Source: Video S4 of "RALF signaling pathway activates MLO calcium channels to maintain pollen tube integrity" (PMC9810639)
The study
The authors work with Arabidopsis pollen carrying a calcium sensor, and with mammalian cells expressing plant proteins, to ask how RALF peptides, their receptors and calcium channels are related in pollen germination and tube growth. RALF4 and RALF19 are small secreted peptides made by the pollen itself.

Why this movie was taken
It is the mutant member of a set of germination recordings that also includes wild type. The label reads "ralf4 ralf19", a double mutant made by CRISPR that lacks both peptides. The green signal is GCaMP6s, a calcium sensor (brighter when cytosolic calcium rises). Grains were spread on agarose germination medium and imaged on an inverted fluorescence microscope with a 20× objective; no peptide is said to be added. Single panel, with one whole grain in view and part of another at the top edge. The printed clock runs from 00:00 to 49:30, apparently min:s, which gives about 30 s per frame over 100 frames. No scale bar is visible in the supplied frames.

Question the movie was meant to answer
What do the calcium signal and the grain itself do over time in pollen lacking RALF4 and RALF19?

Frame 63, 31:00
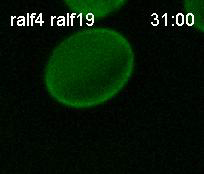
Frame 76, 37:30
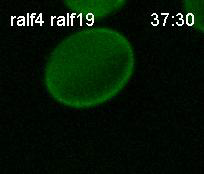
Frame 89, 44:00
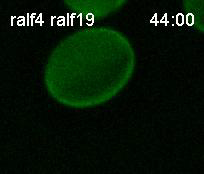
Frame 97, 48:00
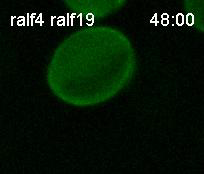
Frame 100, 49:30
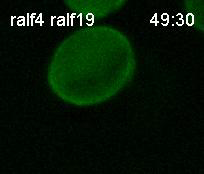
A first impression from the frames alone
The grain collapses abruptly after 47 min, with no resolved tube and no preceding calcium surge. Seen: after a long quiet hold, the grain shortens by about 3% and loses about 6% of its projected area within one 30 s interval. The end beside the dim flank turns soft and a faint haze appears outside it. GCaMP6s shows no sustained rise beforehand. Established: pollen lacking RALF4/19 is known mainly for tubes that burst soon after emerging, and lysis is usually linked to lost wall integrity. Inference: here the failure occurs at or before the exit stage, which suggests that the peptides also protect the grain's own exit region. The background asks about calcium and does not predict a silent grain-stage collapse. This is one grain, and an unhealthy grain or a very short unresolved tube remains possible.

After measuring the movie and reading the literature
Mutant pollen grain bursts without a calcium surge
One pollen grain lacking RALF4 and RALF19 abruptly shrinks and appears to leak at one end after 47 minutes, with no visible tube and no general calcium rise first, as the source paper itself reports.

Pollen makes RALF4 and RALF19 to keep its own tube from bursting. This movie follows one grain lacking both for 49.5 minutes. What it cannot test should be said first: there is one mutant grain, no membrane dye, no depth information and no rescue, so neither the cause nor the absence of a very short tube can be settled here.

The collapse is real. Between frames 95 and 96 the grain loses 2.6-3.5% of its projected area, depending on threshold, against a usual scatter of about 0.5%. The first reader's 6% is the loss reached over five intervals, and compared with the first frame the net loss is only 2.8%. Neighbouring grains do not move. The lower-left outline pulls in, the right edge blurs, and faint haze spreads only on the right and lower right. I read this as leakage at one end, probably the germination aperture; both are inference.

The right margin brightened one frame before the grain shrank. This could be bulging, early leakage or local calcium. The same end also crept out slowly, but once shift and rotation are removed the creep is about 2 pixels, and the same measurement gave equally large or erratic values in the comparison grains. I put no weight on it.

The calcium statement holds at 30 s sampling. Once fading is removed, the core never exceeds +4.3%, whereas the wild-type movie shows repeated bright spots and then a tube. A shorter rise would be missed. After collapse the mean signal rises 8%, unexplained: sensor concentration or calcium entry.

None of the main finding is new. The text and the legend of this video state that no calcium elevation was detected before the grain collapsed. Fig. 1d plots the missing rise for ten grains, and Fig. 1f shows mutant grains beside expelled contents. The remaining supplements concern other experiments. The authors conclude that RALF4/19 are needed for the aperture calcium signal before tube formation. The reader's further inference, that the peptides protect the exit region itself, fits but is not tested by this grain. Bulging and early rupture are also described for the receptor mutants anx1 anx2.

What is left is the local margin change about 30 s before collapse, in one grain. It would need many grains, faster imaging and a membrane dye before it meant anything.

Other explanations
Within the best explanation: a very short tube or blunt bulge bursts on emergence, rather than a strictly grain-stage failure; about even odds, undecided. For: margin step at frame 95. Against: no protrusion like wild type frames 60-65. 
Rivals outside it: 
(1) Non-specific death, from poor health or light damage (about 13%). For: single grain, 100 exposures, bleaching. Against: wild-type and R240C grains survive the same 30 s schedule, though that is one grain each and exposure may differ. 
(2) Roll or focus change of this grain alone (about 4%). For: after alignment the post-collapse outline resembles a displaced frame-1 outline. Against: growing one-sided haze and unmoved neighbours. 
(3) A local or sub-30 s calcium rise triggers rupture (about 3% as sole cause). For: brightening at frame 95. Against: it is restricted to the outer margin, where outward movement or early leakage would give the same signal; a single-wavelength sensor cannot separate them.

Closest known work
Nearest: PMC9810639, the source paper (opened), same grain and same statement. Left as new: only the timing and place of the failure in this one grain. 
PMC6158268 (opened): states that anx1 anx2 tubes rupture shortly after germination; same pathway, tube stage, no grain calcium. 
PMC3841104 (opened): anx1 anx2 pollen forms bulges and bursts; up to 80% of rbohH rbohJ germinated pollen ruptures, releasing cytoplasm. 
PMC11591785 (opened): notes that lack of RALF4/19 or LRX8-11 triggers tip bursting; ralf4 tubes grow faster and then burst. 
PMC11136663 (abstract only): Ca2+ spiking in pollen germination; osmosensor channels, not RALF in the part seen.

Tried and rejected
Stage drift (neighbours unmoved). Duplicated frames (none). A sustained whole-cell calcium spike (maximum +4.3%, wild-type spikes seen plainly). General background rise (sector test). Slow creep as a specific precursor: downgraded, because after alignment it shrinks to about 2 px and the R240C and wild-type controls are equally large or erratic; the single-frame fit at frame 95 was poor (rms 0.61) and is not used. Searches for a separate report of grain-stage ralf4 ralf19 rupture found only tube-stage papers; the original 2017 mutant papers were not retrieved.

